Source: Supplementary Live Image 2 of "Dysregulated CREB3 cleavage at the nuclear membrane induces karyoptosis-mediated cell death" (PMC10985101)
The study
The authors express different forms of CREB3, a membrane-anchored transcription factor, in cultured human cancer cells and examine the nucleus and cell fate. The forms include the full-length protein (CREB3-FL) and its cleaved form without the membrane anchor (CREB3-CF).

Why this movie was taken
It is one of three live recordings of SK-MEL-2 melanoma cells stably expressing an empty control (mock), CREB3-FL or CREB3-CF. The file does not say which; if the three movies follow the order in the text, this one is CREB3-FL, but this is unsure. Imaging is holotomography (Tomocube HT-X1), without fluorescent markers: grey level reflects refractive index, brighter presumably meaning higher. Single panel, labelled XY; whether it is one plane or a projection is not stated. The printed clock runs from 00:00:00 to 12:00:00 over 289 time points, about 2.5 min apart. Scale bar 5 µm.

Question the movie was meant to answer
What happens to the shape and integrity of the nuclei, and to the cells as a whole, over 12 h?

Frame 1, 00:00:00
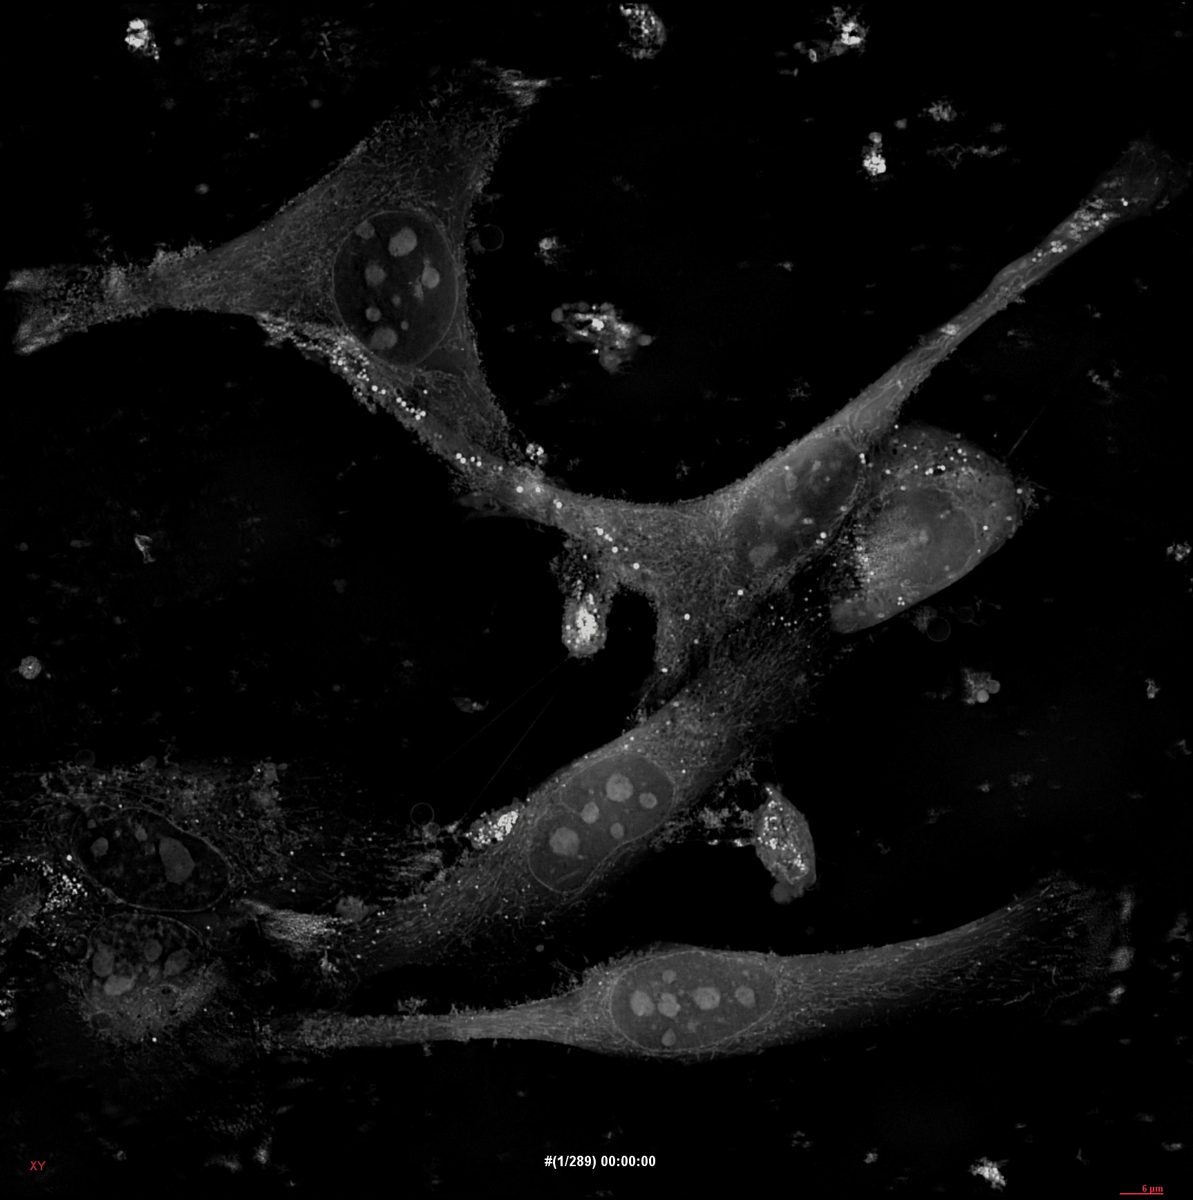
These are SK-MEL-2 melanoma cells, adherent and in interphase, whose nuclei are being tested for how well they hold together when a form of CREB3 may be present. CREB3 is known to be anchored in the ER membrane, which is continuous with the nuclear envelope; proteolysis can free its cytosolic part to enter the nucleus and switch on genes. A review reports that the full-length protein can also tether chromatin at the inner nuclear membrane (PMC12652670). The full-length protein could therefore act at membranes, and the cleaved form mainly through transcription. Nothing here reveals which form, if any, these cells express.

A nucleus normally keeps its shape because the lamina stiffens the envelope against chromatin pressure from within and cytoskeletal pull from outside. That balance holds for now in most cells: their nuclei are smooth ovals with a continuous thin rim, and dense nucleoli stand out against more dilute nucleoplasm. One nucleus, in the central elongated cell, has a slight waist, perhaps a fold. The lower of two touching nuclei in the lower-left group is less regular: dense cytoplasm hides one side, and small rim-bounded round bodies lie at its edge.

The cells are spread and polarised, sending long processes toward or across neighbours. Fine cytoplasmic threads are probably mitochondria, and bright granules probably lipid droplets or other dense vesicles. A compact, thicker cell beside the central group shows a less distinct nucleus, perhaps because it is less spread. Small granular bodies between cells suggest shed fragments or earlier death, but no large cell is visibly disintegrating.

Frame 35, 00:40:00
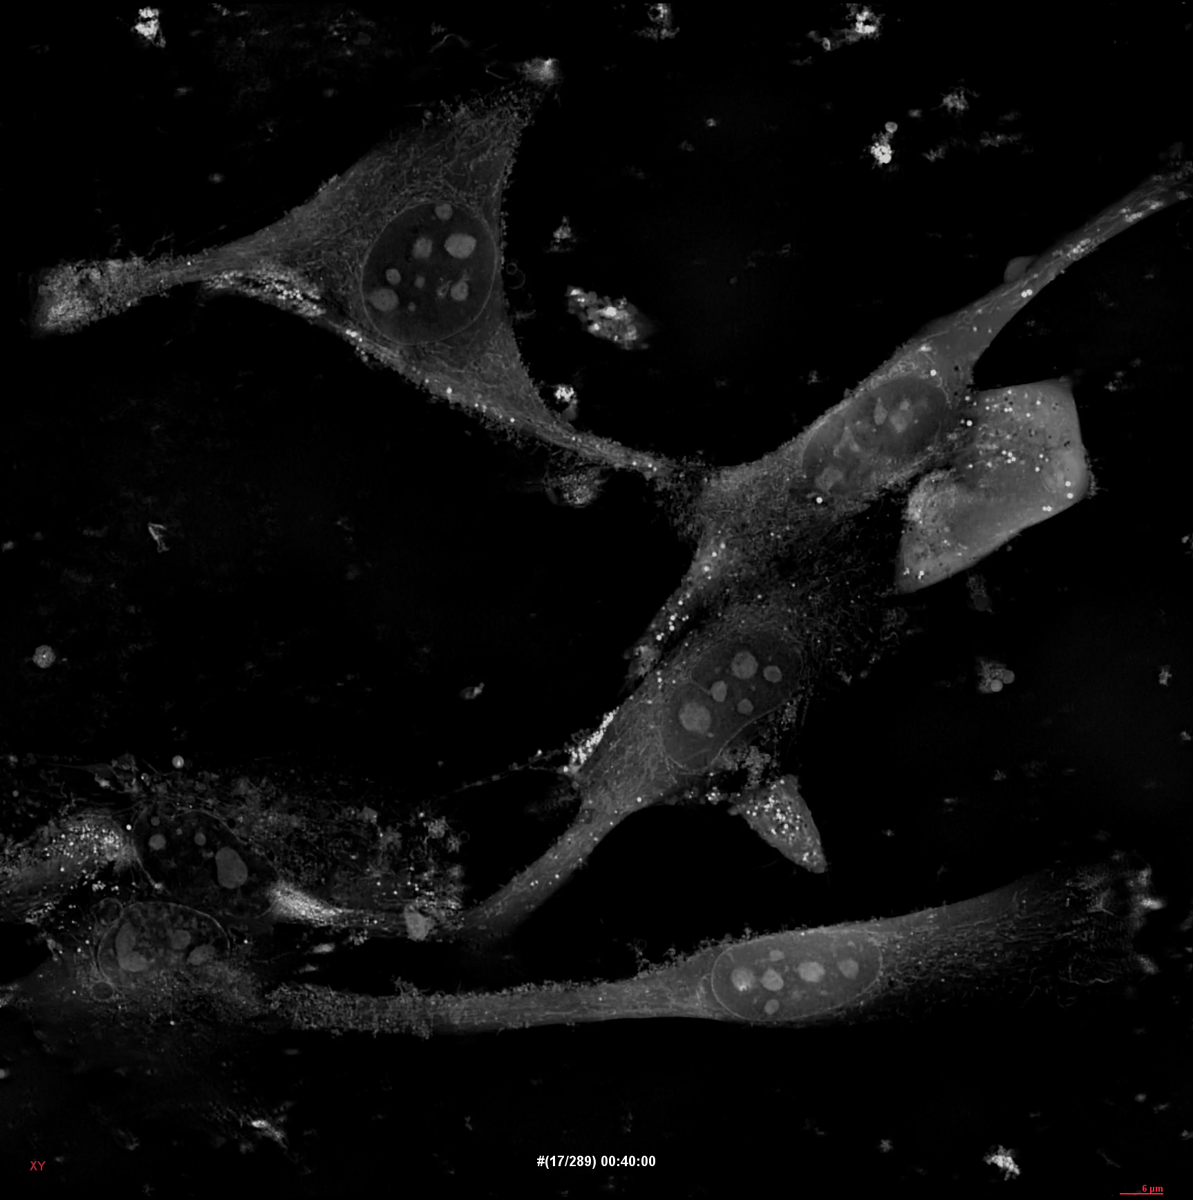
The cells are migrating, and their nuclei are being carried along and turned without visibly breaking. In the central elongated cell, the nucleus moves roughly 20 µm toward its upper neighbour while the broad rear narrows into a tail, which fits actomyosin contraction releasing rear adhesions. The lowest cell also shifts its nucleus about 12 µm along its axis although its ends move little, so cytoskeletal forces are probably moving the nucleus within the cell. In the triangular cell, the nucleoli turn together by about 40°, so the nucleus rotates as one body, probably driven by the cytoskeleton through envelope linkages.

Rims stay continuous and nucleoli distinct; the waist in the central nucleus persists without deepening clearly. The bridge to the triangular cell thins as the upper central cell draws away. The compact cell becomes angular and shifts outward, so it is motile rather than visibly dying. The irregular lower-left nucleus keeps its round, thin-rimmed bodies, about 3–4 µm wide, pressed against its edge. They could be micronuclei, envelope blebs or large vesicles; their smooth interior, without the nucleus's mottled texture, favours vesicles but does not settle it.

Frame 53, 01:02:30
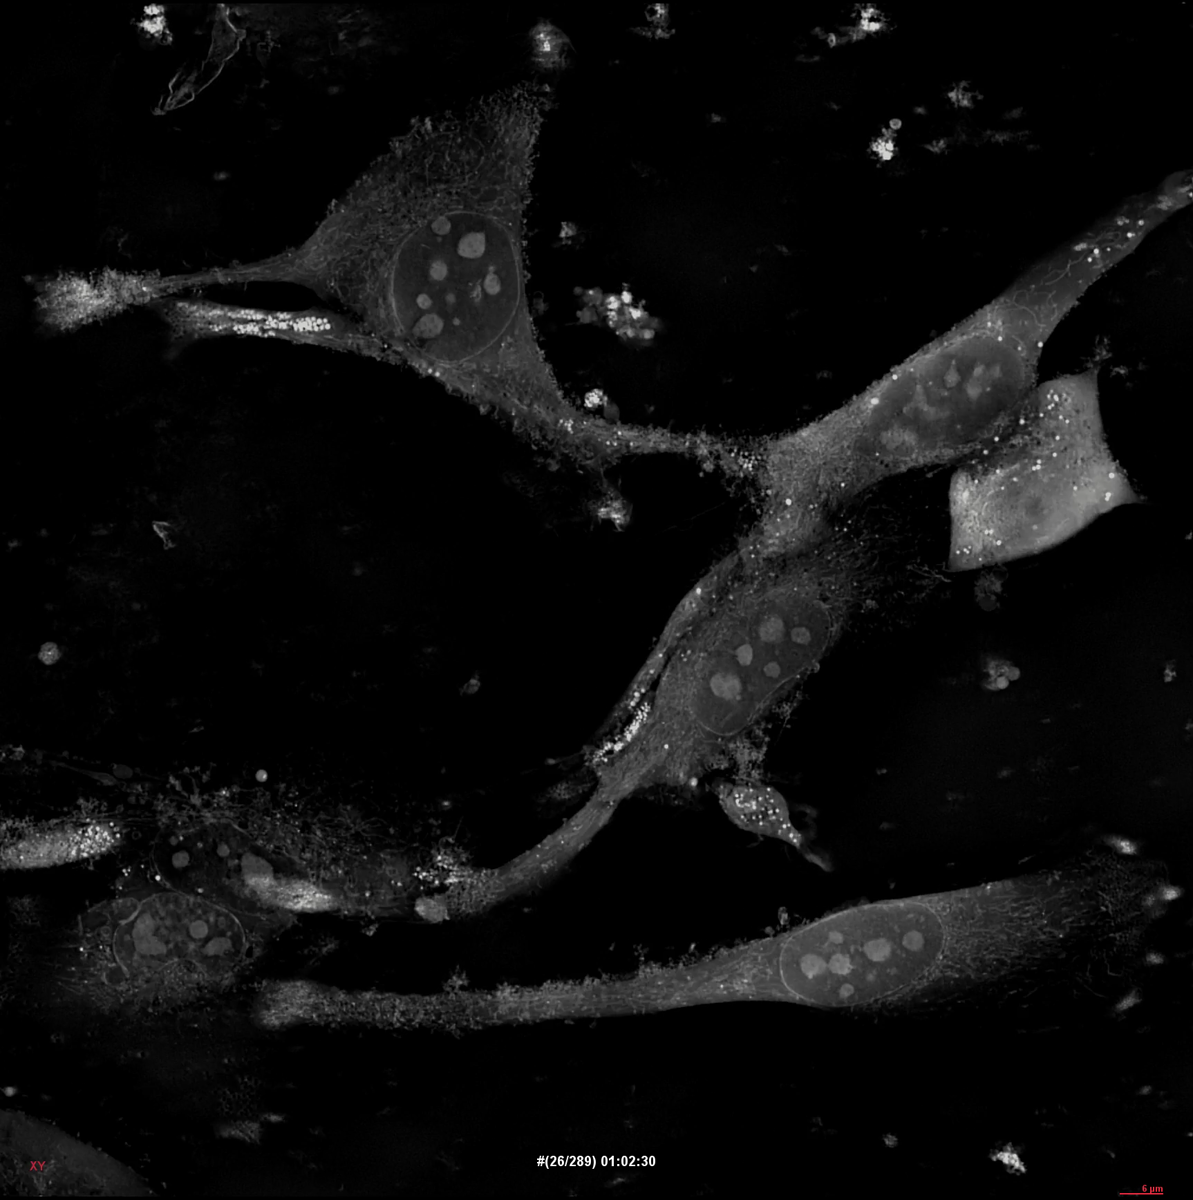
The cells keep migrating, mainly by pulling their nuclei forward and drawing in the rear. The upper central nucleus advances about 8 µm into its broadened leading process, while the cell's thin tail separates from the central cell alongside it. Granules are crowded in that tail, probably because its volume is shrinking. A similar granule-packed strand splits away from the triangular cell, either its own trailing process or a neighbour's.

The nuclei tolerate these forces. The lowest one slides another 8–9 µm between nearly fixed cell ends. The triangular cell's nucleus turns back by roughly 25°, opposite to its earlier rotation, with its nucleoli keeping their arrangement; the force turning it therefore changes sign within minutes rather than driving a steady spin. The central nucleus's waist looks shallower, favouring a reversible fold over permanent damage. The outlines beside the lower-left nucleus remain ambiguous.

The compact cell moves outward and its edges bow inward between pointed corners, suggesting tension between adhesions. The small body below the central cell rounds into a tailed bead, probably a retracting process or fragment.

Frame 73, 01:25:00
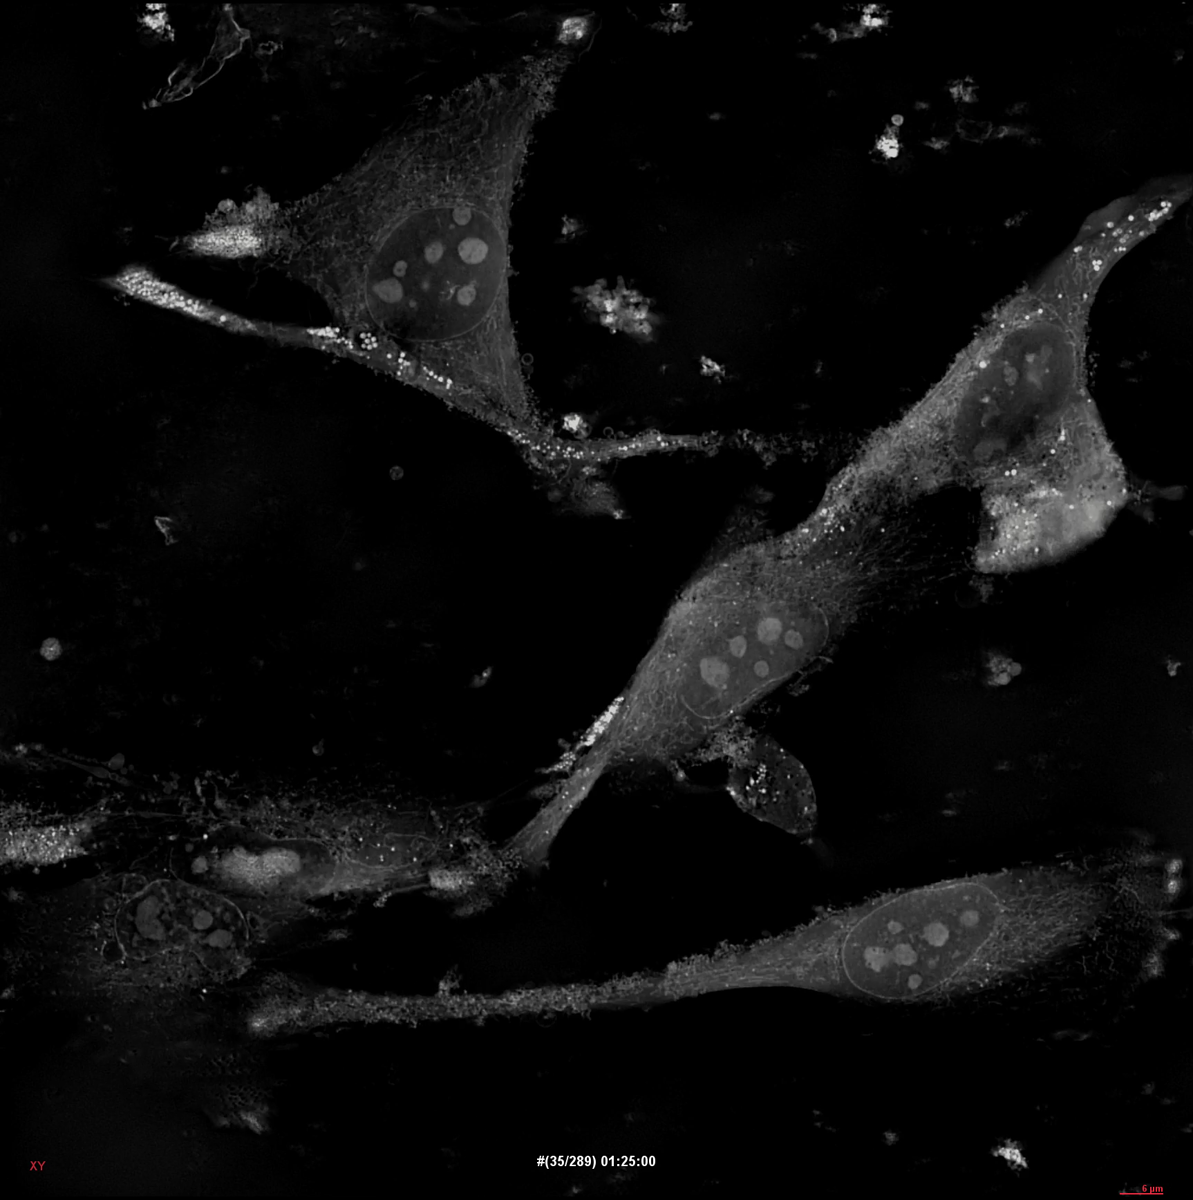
Tension stored in the cells' trailing processes is now being released, most abruptly in the triangular cell. Its left arm holds, then recoils about 20 µm within roughly 5 min and ends as a short granule-packed stump; failure of tip adhesions under actomyosin pull probably explains this better than slow disassembly. The granular strand beside it stays extended. The central cell's tail also retracts, yet its nucleus barely moves, so rear retraction and nuclear transport are not tightly coupled here.

The upper central nucleus moves about 9 µm and swings to follow the narrowing front, where its cell now overlaps the compact cell. The lowest nucleus slides another 8 µm or so, and the triangular cell's turns about 35° as a unit. None visibly ruptures; the scalloped lower-left rim remains ambiguous.

The beaded body below the central cell flattens into a broad lobe, so it is not simply retracting debris; it is probably an actively spreading protrusion or cell fragment.

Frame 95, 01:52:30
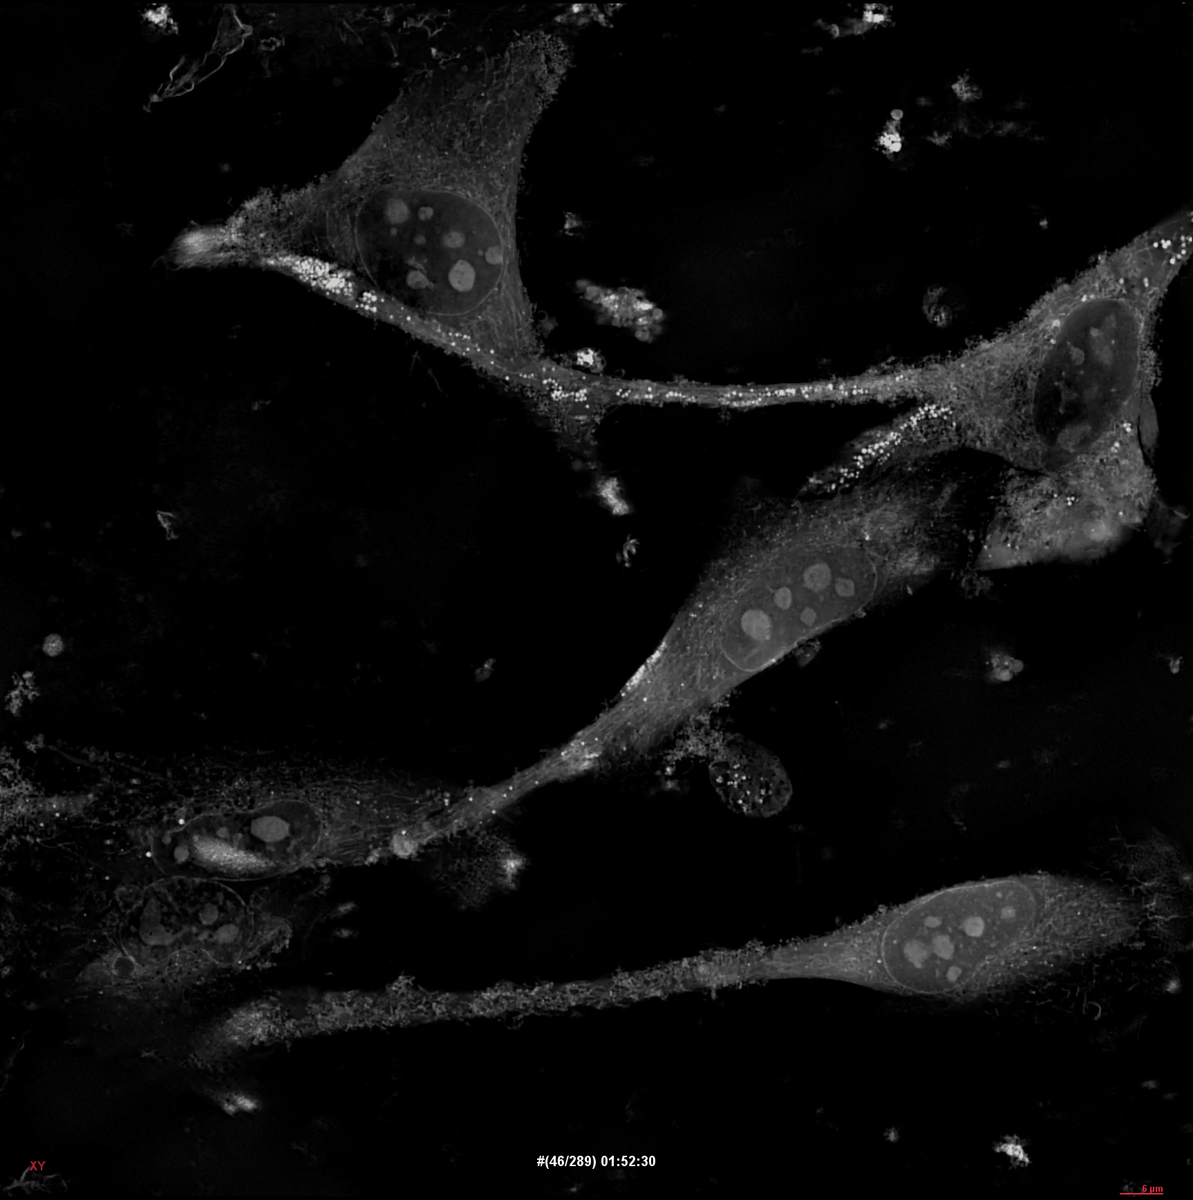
The upper central cell seems to be pulling its long rear processes in behind its advancing body. The granular strand broadens where it meets this cell and becomes packed with vesicles along its length, so it may be this cell's trailing process, lying against the triangular cell. Its far end draws in about 20 µm, mostly in the first 12 min, then stalls, slower than the earlier recoil. The cell's other tail peels off the central cell and shortens to a granular stump.

The triangular cell's nucleus turns about 75–80° with its nucleoli in register, almost all of it in the same 12 min in which the strand beside it collapses; it then stops. A sudden loss of pull on that side would unbalance the forces on the nucleus and could explain both the burst and the halt, though the two are linked only in time. Nuclei keep moving as intact units: the upper central and central nuclei each advance about 9 µm and the lowest about 5 µm. The central cell's tail, which had retracted, is now long again and meets the lower-left group, either re-extending or stretched from a neighbour contact.

One lower-left nucleus now has a clear rim with a dense elongated body across it, probably overlying cytoplasm; its scalloped neighbour stays ambiguous. The lobe below the central cell rounds up again, so its spreading was temporary.

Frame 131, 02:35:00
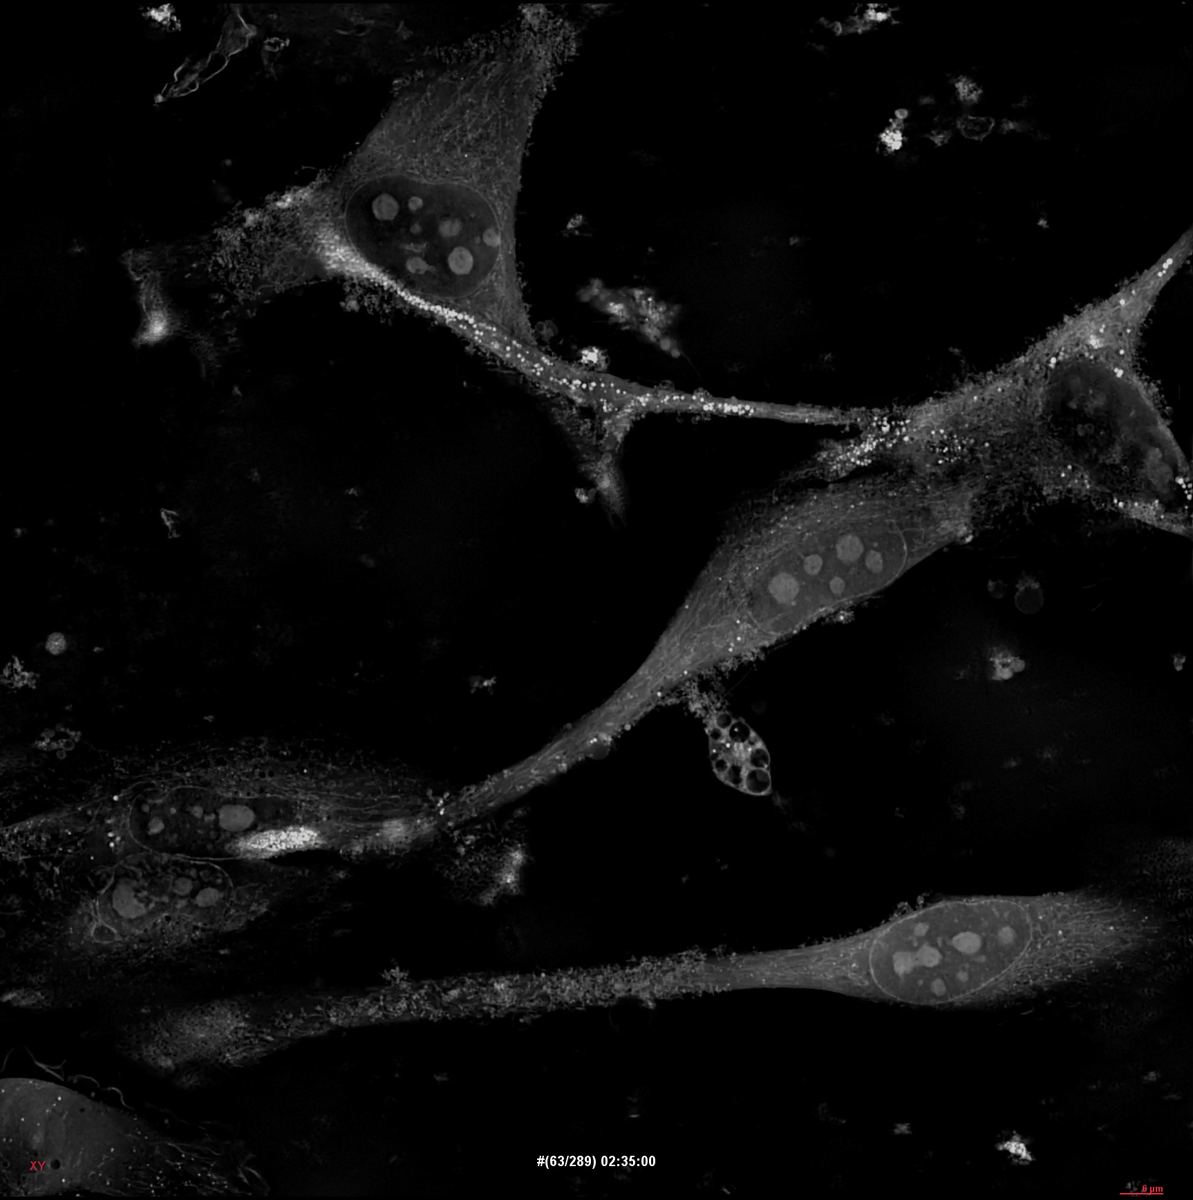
The cells keep migrating and remodelling their contacts, but a small body below the central cell now vacuolates. It shrinks and, from about 02:20, fills with round, low-index compartments while still tethered to that cell. With no nucleus visible, it is probably a failing cell fragment; swollen organelles or macropinosomes could both produce this.

The compact cell rounds, shrinks and is gone from view by about 02:27 as the upper cell spreads into its place. It may have detached, left the imaged plane or died; no burst is visible.

Nuclear transport mostly slows. The central nucleus advances about 5 µm without an obvious waist, while the lowest drifts back about 3 µm as its cell's long tail re-spreads. The triangular cell's nucleus turns back about 15°, and its stump resumes spreading. The upper nucleus swings markedly; its blurred rim does not show rupture.

In the lower-left, the dense body and the nucleus beneath slide in opposite directions, confirming that the body lies outside it, probably as the central cell's tail tip. The nucleus below them is now seen to be indented on its lower side, with dense cytoplasm filling the notch, a place where centrosome and Golgi often sit. A ruffling cell enters from below.

